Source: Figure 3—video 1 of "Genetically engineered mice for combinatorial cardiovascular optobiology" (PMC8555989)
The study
The authors made 21 mouse lines that express light-activated effectors or fluorescent calcium sensors in chosen cell types, mainly cardiovascular, and tested where and how these work.

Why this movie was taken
To test the Myh6-GCaMP8 line in the living heart. Heart muscle cells express the calcium sensor GCaMP8 (green, brighter when calcium rises). Texas Red dextran injected into the blood labels vessels (shown magenta; the caption says red); it does not sense calcium, so it serves as a reference for motion. Intravital two-photon imaging of the left ventricle free wall in an anaesthetised, ventilated mouse, through a window probe glued to the heart. Stacks (2 µm steps, 30 frames/s) were rebuilt into a volume by position in the cardiac or respiratory cycle. Single panel, 3D view in a box, apparently about 166 × 166 × 100 µm as in the matching figure; axis numbers are probably µm. In that figure x is anterior–posterior, y apex–base, z epicardium–endocardium. No clock is printed; that the frames step through the cardiac cycle is inferred.

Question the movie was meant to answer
How do the calcium signal in heart muscle cells and the vessel signal behave as the ventricle beats?

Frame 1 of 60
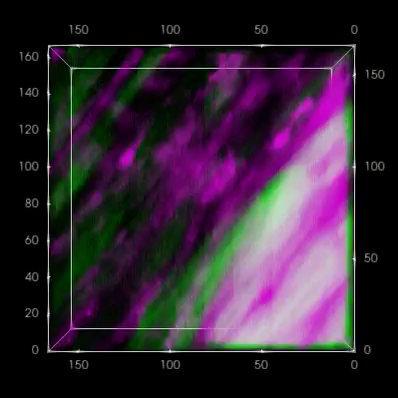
The ventricular wall here is a weave of heart muscle cells and the capillaries that feed them, running side by side along one oblique fibre axis. The myocytes carry GCaMP8 and appear as elongated bands, while dextran-filled plasma marks the narrow vessels between them. In heart muscle generally, each action potential opens L-type calcium channels, and the entering calcium triggers a larger release from the sarcoplasmic reticulum through ryanodine receptors. Calcium binds troponin C and the cell shortens; SERCA and the sodium–calcium exchanger then clear it and the cell relaxes. Gap junctions pass excitation so quickly that cells across a field this small should brighten almost together. The movie tests whether GCaMP8 reports that cycle in the beating wall, with the dextran showing how much change is merely motion.

At this moment GCaMP8 is dim in most myocytes, which would suit low calcium, but one frame gives no baseline and I cannot assign a phase. The myocytes toward one corner look far brighter, yet the dextran channel is also uniformly bright there, close to its display ceiling, so this probably reflects tissue nearer the window or better signal collection rather than a local calcium rise. The dextran-coloured stripes inside that corner are gaps between bright myocytes, not separate vessels, and dextran cannot serve as the motion reference there. Elsewhere, a GCaMP8 increase without a matching dextran increase would be the convincing sign of a transient.

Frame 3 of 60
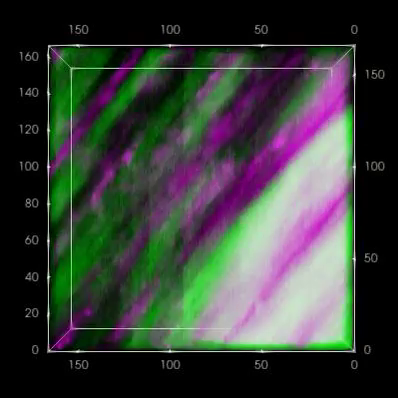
The heart muscle cells are entering the calcium upstroke of a beat, and the wall is already on the move. GCaMP8 more than doubles in myocytes outside the bright corner, while dextran in the same area rises by only about a sixth. Movement toward better focus should raise both signals alike, so a real cytosolic calcium rise fits best, presumably sarcoplasmic reticulum release triggered by calcium entry. The bright corner gains GCaMP8 too, although its dextran is pinned near the display ceiling and cannot rule out motion there.

The broad rise suits near-synchronous excitation. The straight-edged steps in GCaMP8 are probably reconstruction seams, not a calcium wavefront.

The vessels make the first large move of contraction. A bright capillary segment fades where it was while matching segments strengthen up to about 25 µm farther along the fibre axis, toward smaller apex–base values, and the branched central patch blurs into both its old and its new place. Several slightly different cardiac phases are probably blended in each volume, so fast travel appears as a cross-fade and a smear. The narrow, streaky vessels here are therefore no evidence of squeezing.

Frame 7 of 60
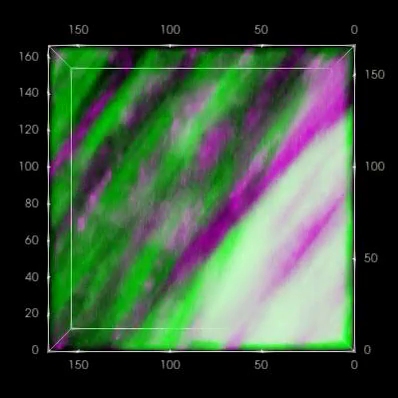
The heart muscle cells are still on the rising side of the calcium transient. GCaMP8 climbs by roughly 60% in myocytes outside the bright corner, including central cells that were dim, while dextran rises by about 20%. This strengthens the case for a shared cytosolic calcium rise. The myocytes in the bright corner stop gaining signal early, probably because they reach the display ceiling, so their timing cannot be judged. Because GCaMP8 takes time to bind calcium and brighten, free calcium has probably risen faster than the signal.

The wall completes its first large move and keeps going. The branched central patch settles into its new place, about 30 µm from where it began, and a small dextran-filled segment reappears very roughly 15 µm farther along the fibre axis. Contraction is the likely driver: in an earlier two-photon study of beating mouse ventricle the heartbeat moved tissue about 32 µm along each in-plane axis but only about 4 µm in depth, whereas breathing acted mainly in depth [PMC6079295]. Translation alone does not show how much these cells shorten. A dark lane in GCaMP8 now stands out beside the bright corner and looks like a broad vessel, but its dextran merges into the corner's flat bright area, so its width says nothing about vessel calibre. The straight-edged step has gone, which fits a reconstruction seam.

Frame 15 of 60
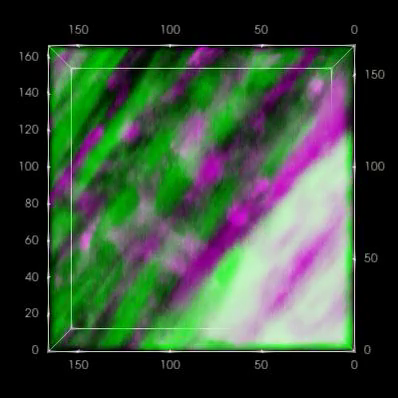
The heart muscle cells pass the peak of the GCaMP8 signal and start very gently down. GCaMP8 reaches its maximum early in the interval and by its end has lost roughly a tenth across the field, with larger losses beside the bright corner and none on the far side. Some central cells stand out more strongly while strips beside them dim, a mixed change that suits tissue moving through depth on top of the shared signal. GCaMP8 may hold its signal after free calcium starts to fall, so SERCA uptake is probably already under way.

The wall keeps moving after the calcium signal has peaked. Vessels on both sides of the field shift together by roughly 10 µm, mainly toward smaller apex–base values and mostly early in the interval, then slow almost to a stop. Contraction therefore appears to reach its farthest point several frames after the GCaMP8 peak, the same order reported before in the beating mouse ventricle [PMC6079295]. Dextran outlines also sharpen, consistent with slower tissue and less smear. Several vessel profiles become shorter and rounder; compression is possible, but so is reduced smear or a changed view through depth.

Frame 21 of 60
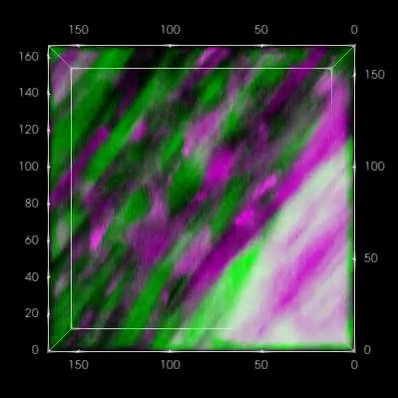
The calcium decline is now clear in the heart muscle cells. GCaMP8 falls by about 30% in myocytes across the field, including the far side that had held its level, while dextran in the vessels between them loses less than a tenth and becomes clearer. Loss of focus should weaken both signals, so falling calcium is the better explanation, presumably through SERCA uptake and sodium–calcium exchange. The bright corner loses GCaMP8 as well, although its dextran is pinned near the display ceiling and is no reference there. The decline is partial, and GCaMP8 unbinding probably lags free calcium.

The wall is much quieter than during the upstroke and is turning round. Most vessel landmarks drift only about 5–6 µm, chiefly along the anterior–posterior axis and opposite to their earlier course, so large displacement cannot easily explain the widespread dimming. Several central vessel profiles become more distinct and elongated along the fibre axis. Early relengthening of myocytes could contribute, but less smear and less overlapping GCaMP8 could also reveal them. One strip bordering the bright corner instead becomes more GCaMP8-dominated as dextran overlap falls, probably a local depth shift.

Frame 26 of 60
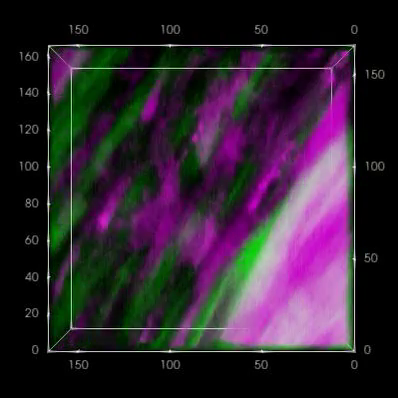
The heart muscle cells are now well into the calcium decline, and the fall looks shared across the wall. GCaMP8 loses more than half its remaining signal, most steeply in the central myocytes late in the interval, leaving many of them nearly dark, while dextran loses only about a sixth and most vessels between them stay visible. Even the bright corner shifts from mixed signal to mostly dextran because its GCaMP8 falls while its dextran stays pinned, which suggests that its myocytes follow the same cycle. Calcium removal, mainly back into the sarcoplasmic reticulum by SERCA in mouse myocytes, is the likely cause.

The quiet wall is moving again. Several vessels travel together by roughly 7–10 µm, mostly toward larger apex–base values. Movement building after calcium has begun to fall would suit troponin releasing calcium and the wall relaxing, though breathing could contribute. Calcium leads by a clear margin: most of the GCaMP8 transient has gone while the wall is still near its contracted position. Depth shifts probably explain some local changes, such as the narrowing GCaMP8-rich strip bordering the bright corner, but not such widespread dimming. The branched central vessel profile probably stands out because overlapping GCaMP8 has faded.

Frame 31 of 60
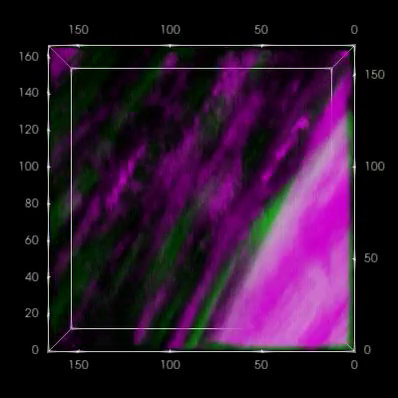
The wall makes its main return toward the relaxed position while the heart muscle cells near the end of the calcium decline. Vessels travel roughly 23–26 µm along the fibre axis toward larger apex–base values, most of it in a step midway through the interval; the halt just before it is a repeated volume, not a pause in the heart. Motion this large, with calcium already low, supports mechanical relaxation lagging calcium removal, though breathing or passage through depth could contribute.

GCaMP8 more than halves again, leaving most central myocytes almost dark and those on the far side only faint, while most dextran persists in the vessels between them. Even the GCaMP8-rich strip bordering the bright corner dims and narrows. This suits SERCA and sodium–calcium exchange bringing cytosolic calcium close to its diastolic level, although some residual signal could reflect slow GCaMP8 unbinding or resting fluorescence.

Vessels draw out into long, continuous streaks during the step. A capillary segment fades at its old place as it strengthens ahead, so the streaks are probably smear from neighbouring phases blended together rather than capillaries stretched by relengthening myocytes.

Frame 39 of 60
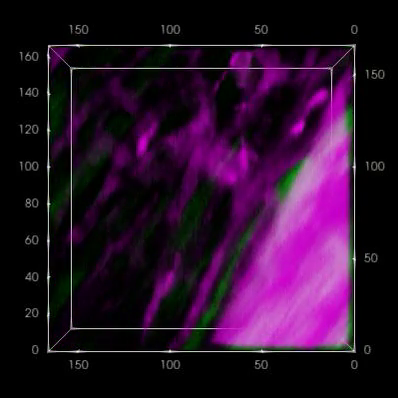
The heart muscle cells have probably reached diastole, with calcium near its resting level and the wall coming to rest. GCaMP8 falls only slightly further. The faint signal left in central myocytes, and the brighter signal in the strip bordering the bright corner, probably reflects resting fluorescence plus some out-of-step depth, rather than new calcium release.

The wall finishes the excursion that began during the calcium decline. Vessels on both sides of the central patch travel about 15–20 µm farther along the fibre axis, quickly at first and then almost stopping. Motion ending after calcium has bottomed out fits mechanical relaxation lagging calcium removal, although breathing could add to it.

As the wall slows, the long dextran streaks shrink to compact segments and the central vessels resolve into a branched patch, as expected if the streaks were motion smear, with depth shifts possibly contributing.

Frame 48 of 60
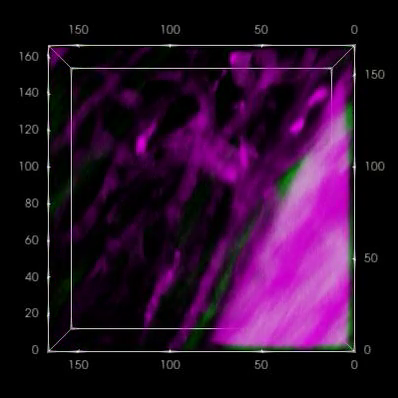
The heart muscle cells are resting in diastole: the wall has stopped, and calcium is settling through the last part of its decline. Vessel landmarks shift by no more than about 1–2 µm, yet GCaMP8 keeps fading slowly in central and far-side myocytes and in the strip bordering the bright corner, while dextran around them holds. My previous note put the leftover signal down to resting fluorescence and depth. This further fading in a still wall, only a few per cent of the transient, suggests that some was the tail of the transient, from late calcium removal or slow GCaMP8 unbinding. The small GCaMP8-rich wedge beside the bright corner barely changes, so resting signal or out-of-step depth still suits it.

Dextran-filled capillaries stand out clearly, outlining dark myocytes, probably because motion smear and overlapping GCaMP8 have decreased. In the left ventricle generally, relaxed muscle lets coronary blood flow more freely in diastole, but no consistent vessel widening shows that here.

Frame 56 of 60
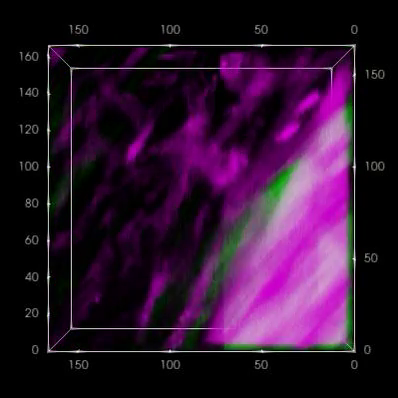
The heart muscle cells are leaving diastolic rest, and calcium probably begins to rise in the best-lit myocytes before the wall moves. In the wedge beside the bright corner GCaMP8 creeps up midway through the interval and then doubles, while dextran there stays flat and vessels nearby have shifted only about 1–4 µm. Passage through depth should have changed both signals, so the first sarcoplasmic reticulum release of the next beat fits better. The strip bordering the corner brightens a little later, with some gain in dextran as well, so motion may contribute there. Most central myocytes stay dark, so a shared calcium rise is not yet established; a rise in those dark cells would settle it. The straight edges within the brightening look like reconstruction seams.

The wall stays almost still for the first half of the interval, then vessels in several regions shift together by roughly 4–6 µm, partly reversing the direction they took during relaxation. Early contraction could drive this. So could breathing, or atrial contraction, which generally tops up and stretches the ventricle just before systole.

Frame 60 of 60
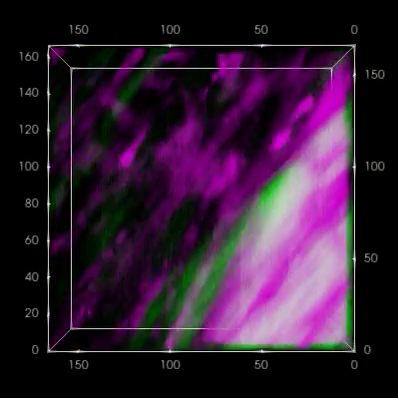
The heart muscle cells are probably entering the calcium upstroke of the next beat. GCaMP8 brightens further in myocytes bordering the bright corner, then in a strip of cells on the far side. Only at the end does it rise faintly in the dark central and far-side myocytes, the test I set in my last note. Across the field outside the corner GCaMP8 more than doubles while dextran gains about a fifth, so renewed sarcoplasmic reticulum release now fits better than passage through depth alone. The staggered order need not be a spreading wave; uneven signal and volume reconstruction could produce it.

Several vessels shift only about 4–6 µm, toward smaller apex–base values and opposite to the relaxation movement. Early contraction suits this, and calcium rising before large displacement is the expected order, though breathing remains possible.

The movie ends before this transient peaks. Overall, GCaMP8 rises, peaks and falls across the wall far more than dextran does, while the vessels mainly report motion, supporting a real calcium cycle in the myocytes.

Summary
Ventricular myocytes couple each excitation to a cytosolic calcium rise, shortening, calcium removal and relaxation. GCaMP8 reports the calcium, while dextran in the vessels tracks wall motion. No clock is printed, so times are frame numbers; every sixth frame is a repeat, leaving 50 distinct volumes. GCaMP8 rises across the field to a peak at frames 8–9, has lost about a tenth by frame 15 and a third by frame 21, and keeps falling steadily to about a fifth of peak by frame 31. It is almost gone from central myocytes by frames 39–48, starts rising beside the bright corner near frame 54 and reaches the central cells by frame 60. Sarcoplasmic reticulum release and SERCA uptake presumably drive this, but were not imaged.

The vessels make a large move along the fibre axis in frames 1–4, reach their farthest point near frames 12–18, return mainly in frames 26–39 and are still around frame 48. The branched central patch travels about 50 µm between these extremes. By frame 60, vessel positions closely match frame 1, as expected for one complete cycle. Myocytes are brighter in frame 1 than in frame 48, so the movie opens early in the upstroke.

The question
The movie answers partly. GCaMP8 in myocytes rises and falls once, broadly together across the field. Dextran-filled vessels stay visible throughout and mainly change position and sharpness. Outside the bright corner, mean dextran varies about twofold over the cycle and GCaMP8 nearly thirtyfold, so motion or signal overlap may add to the change but cannot account for it. Frames 21–26 show myocytes dimming by half while vessels persist. Frames 39–48 strengthen the case, because fading continues as the wall stops, and frames 52–55 do too, because GCaMP8 doubles beside the corner while dextran there is flat and the wall has barely moved.

Limits remain. Dextran is pinned near its display ceiling in the bright corner, so there is no motion reference there. Volumes appear to blend neighbouring phases, which smears fast vessels and slows apparent kinetics. Sorting by cycle position hides beat-to-beat variation. Without an ECG, pressure trace or clock, exact phase, kinetics and the breathing contribution stay unresolved, although in earlier mouse work breathing moved tissue mainly in depth and the heartbeat mainly in plane [PMC6079295].

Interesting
1. Calcium and wall position follow different paths out and back. GCaMP8 outside the corner is about equally dim in frames 1 and 26, yet the central patch sits about 33 µm apart in them, and the wall peaks several frames after GCaMP8. Mechanical relaxation may lag calcium removal. Confidence is moderate; the GCaMP6 signal also peaked before in-plane displacement in earlier work [PMC6079295], but breathing and slow GCaMP8 could distort the loop. Plot calcium against sarcomere length with ECG, pressure and paused ventilation.

2. GCaMP8 appears first beside the bright corner (frame 54) and last in central cells (frame 60). Excitation should cross a field this small far faster, so the lag may come from brighter signal crossing the visible threshold sooner or from reconstruction; a real difference in release timing is less likely. Confidence is low. Line-scan across both groups of cells with a simultaneous ECG.

3. The myocyte strip bordering the corner keeps more of its GCaMP8 signal when its neighbours dim (frames 26–48). It could clear calcium more slowly, express more sensor or lie at another depth. Confidence is low. Track single cells with a calcium-insensitive myocyte marker, then compare decay with SERCA partly inhibited.

